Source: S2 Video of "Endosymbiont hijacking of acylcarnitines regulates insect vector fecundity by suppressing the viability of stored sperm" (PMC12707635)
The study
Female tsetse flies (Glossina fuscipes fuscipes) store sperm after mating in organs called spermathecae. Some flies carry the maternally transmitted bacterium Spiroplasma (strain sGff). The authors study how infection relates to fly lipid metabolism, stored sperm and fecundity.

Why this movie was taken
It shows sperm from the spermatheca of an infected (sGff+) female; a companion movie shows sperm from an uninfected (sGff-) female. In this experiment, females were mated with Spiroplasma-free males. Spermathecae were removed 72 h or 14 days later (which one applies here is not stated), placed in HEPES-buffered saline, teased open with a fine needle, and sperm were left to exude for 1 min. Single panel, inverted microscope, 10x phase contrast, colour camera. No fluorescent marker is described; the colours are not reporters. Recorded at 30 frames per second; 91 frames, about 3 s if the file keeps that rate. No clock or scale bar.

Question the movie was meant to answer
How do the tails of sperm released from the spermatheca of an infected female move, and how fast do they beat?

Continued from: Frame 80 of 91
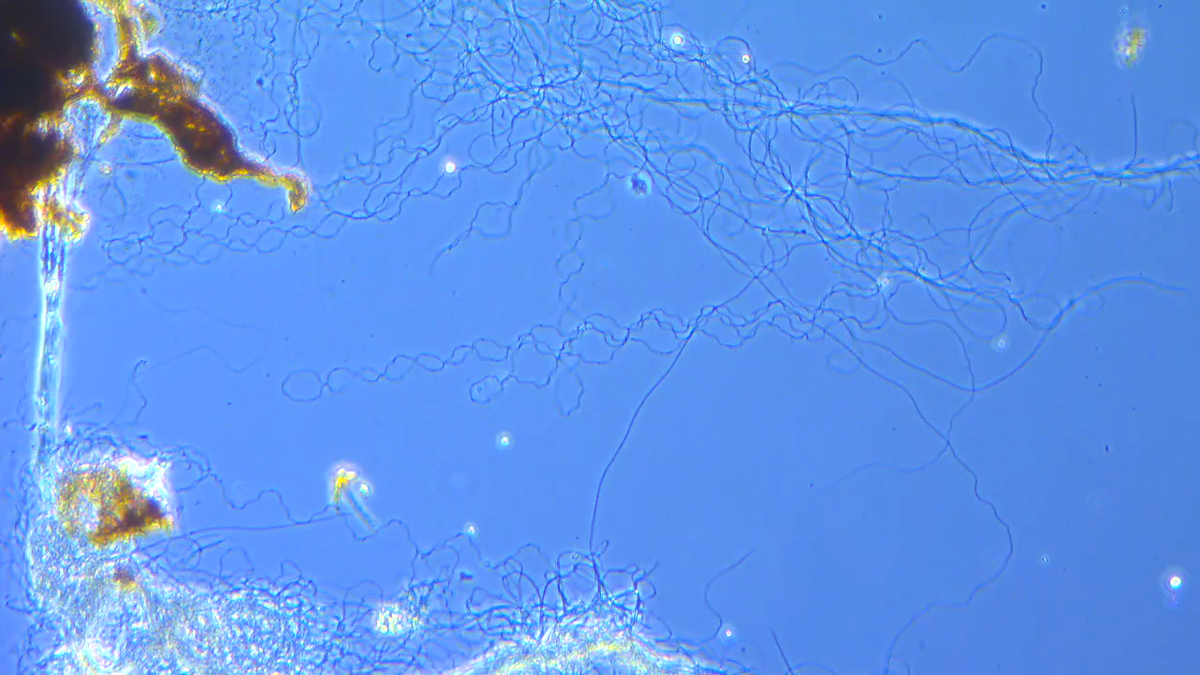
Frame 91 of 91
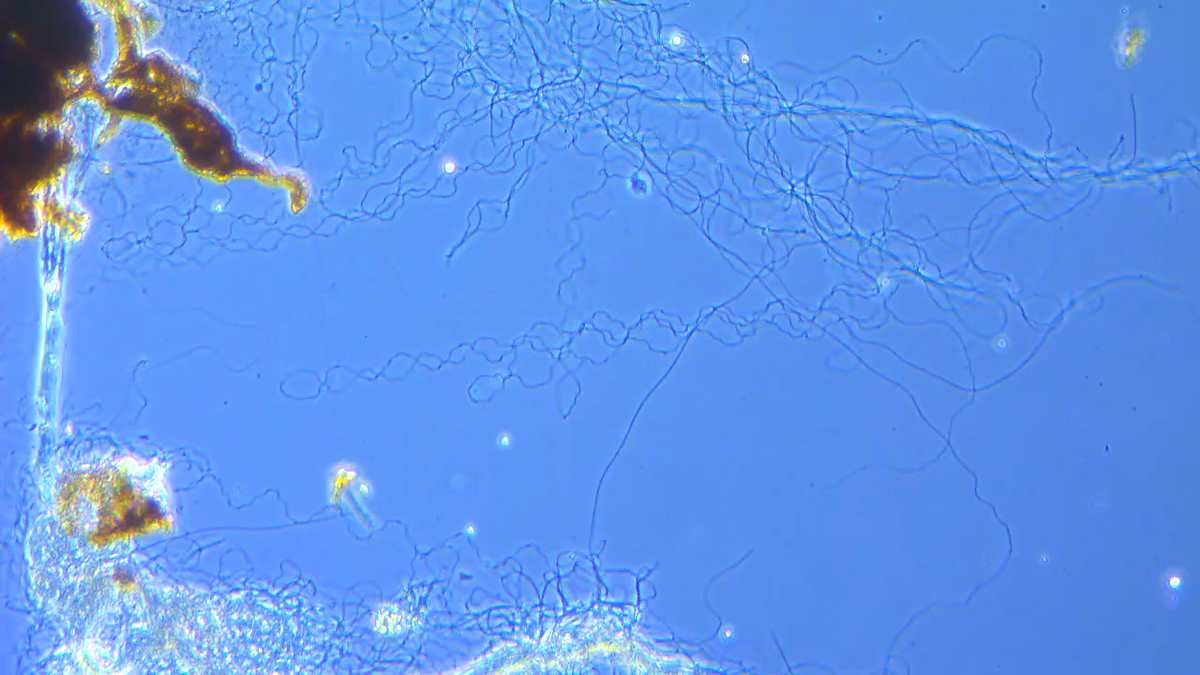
The active sperm beat to the end of the movie, while many tails stay quiet. On the shorter chain, ten successive small bends gave about 3.8 Hz, if the file keeps its rate, each travelling from the end loop toward the base. At the thick cable, a bent free end has swept back into view beside the straight one. The tail between the chains keeps its narrow tip, and the loop behind it has become a slender spindle with a fainter loop beyond. Tails fringing the dense mass have rearranged again, whereas the long, straighter tails persist.

Over 3 s, then, some stored sperm from this infected female retain working, probably dynein-driven tails. Their beat is a small, slow wave laid over large loops that change irregularly, and none swims free. Low energy supply, a quiescent storage state, tangling or dissection damage could each slow or silence tails. A rate from a few tails cannot show an infection effect; that needs matched sperm from uninfected females.

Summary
Sperm stored by an infected female have spilled into saline, partly as single tails and partly in cables and tangles. In insect sperm generally, ATP-powered dynein slides the axoneme's microtubules to bend the tail. Times assume 30 frames per second.

Some tails move from the start: a hooked end on the thick cable collapses into the bundle within 0.07 s. On the shorter looped chain, small bends travel from the end loop toward the base throughout, riding on large loops that change slowly. Larger, irregular sweeps are laid over this beat: one tail between the chains opens by 1.2 s, closes by 1.6 s, frees a tip near 2.1 s and ends narrow at 3 s, and tails fringing the dense mass rearrange. Repeated travelling bends favour active, probably dynein-driven motion over elastic release.

Many long, straighter tails carry no visible waves. The long chain's end creeps outward by nearly half a loop width over 3 s. Fine particles nearby drift the same way, faster, so flow, uncoiling or weak thrust could explain it.

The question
The movie answers it for a few tails. The clearest beat is a small travelling wave at about 3.8 Hz, followed through ten cycles on the shorter chain; that chain's end loop gives about 4.1 Hz and the long chain's end loop a weak signal near 3.6 Hz. Openings and closings of loops, near one per second, are shape changes rather than beats. None of the sperm clearly swims free.

At 30 frames per second, a wave near 26 or 34 Hz could look the same, though sharp outlines favour a slow beat. In earlier work, sperm in tsetse spermathecae averaged 22 Hz from uninfected males and 13 Hz from infected males (PMC8478229), so the rate here would be low. In the companion movie from an uninfected female, small bends in the two end loops peak near 8 and 10 Hz, though less regularly. That fits slower beating in the infected female, but with one movie each and a few tails it cannot establish an infection effect. The supplied kymograph mainly crosses spermathecal wall and gives no rate.

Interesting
1. Several tails form chains of loops with rounded ends. On the shorter chain, bends appear to run on around the end loop, which favours one tail folded back on itself over two partners. Similar chains in the companion movie show that they do not depend on infection. Labelling heads and axonemes, then tracing single sperm at higher magnification, would decide.

2. Beating and quiet tails lie close together in the same saline. Sperm may differ in energy supply or activation, or some may be damaged or restrained. I am confident of the uneven activity, not its cause. Viability and ATP assays on tracked sperm, followed by gentle separation, would test this in infected and uninfected females.

3. Sperm remain aligned in cables after release, while free ends there emerge, sweep and withdraw. Adhesion or secretions might preserve packing during storage while allowing local bending. Persistence is clear; a storage function is speculative, since dissection could stretch tangles into cables. Imaging intact spermathecae, then treating released cables with enzymes that digest secretions, would separate these explanations.

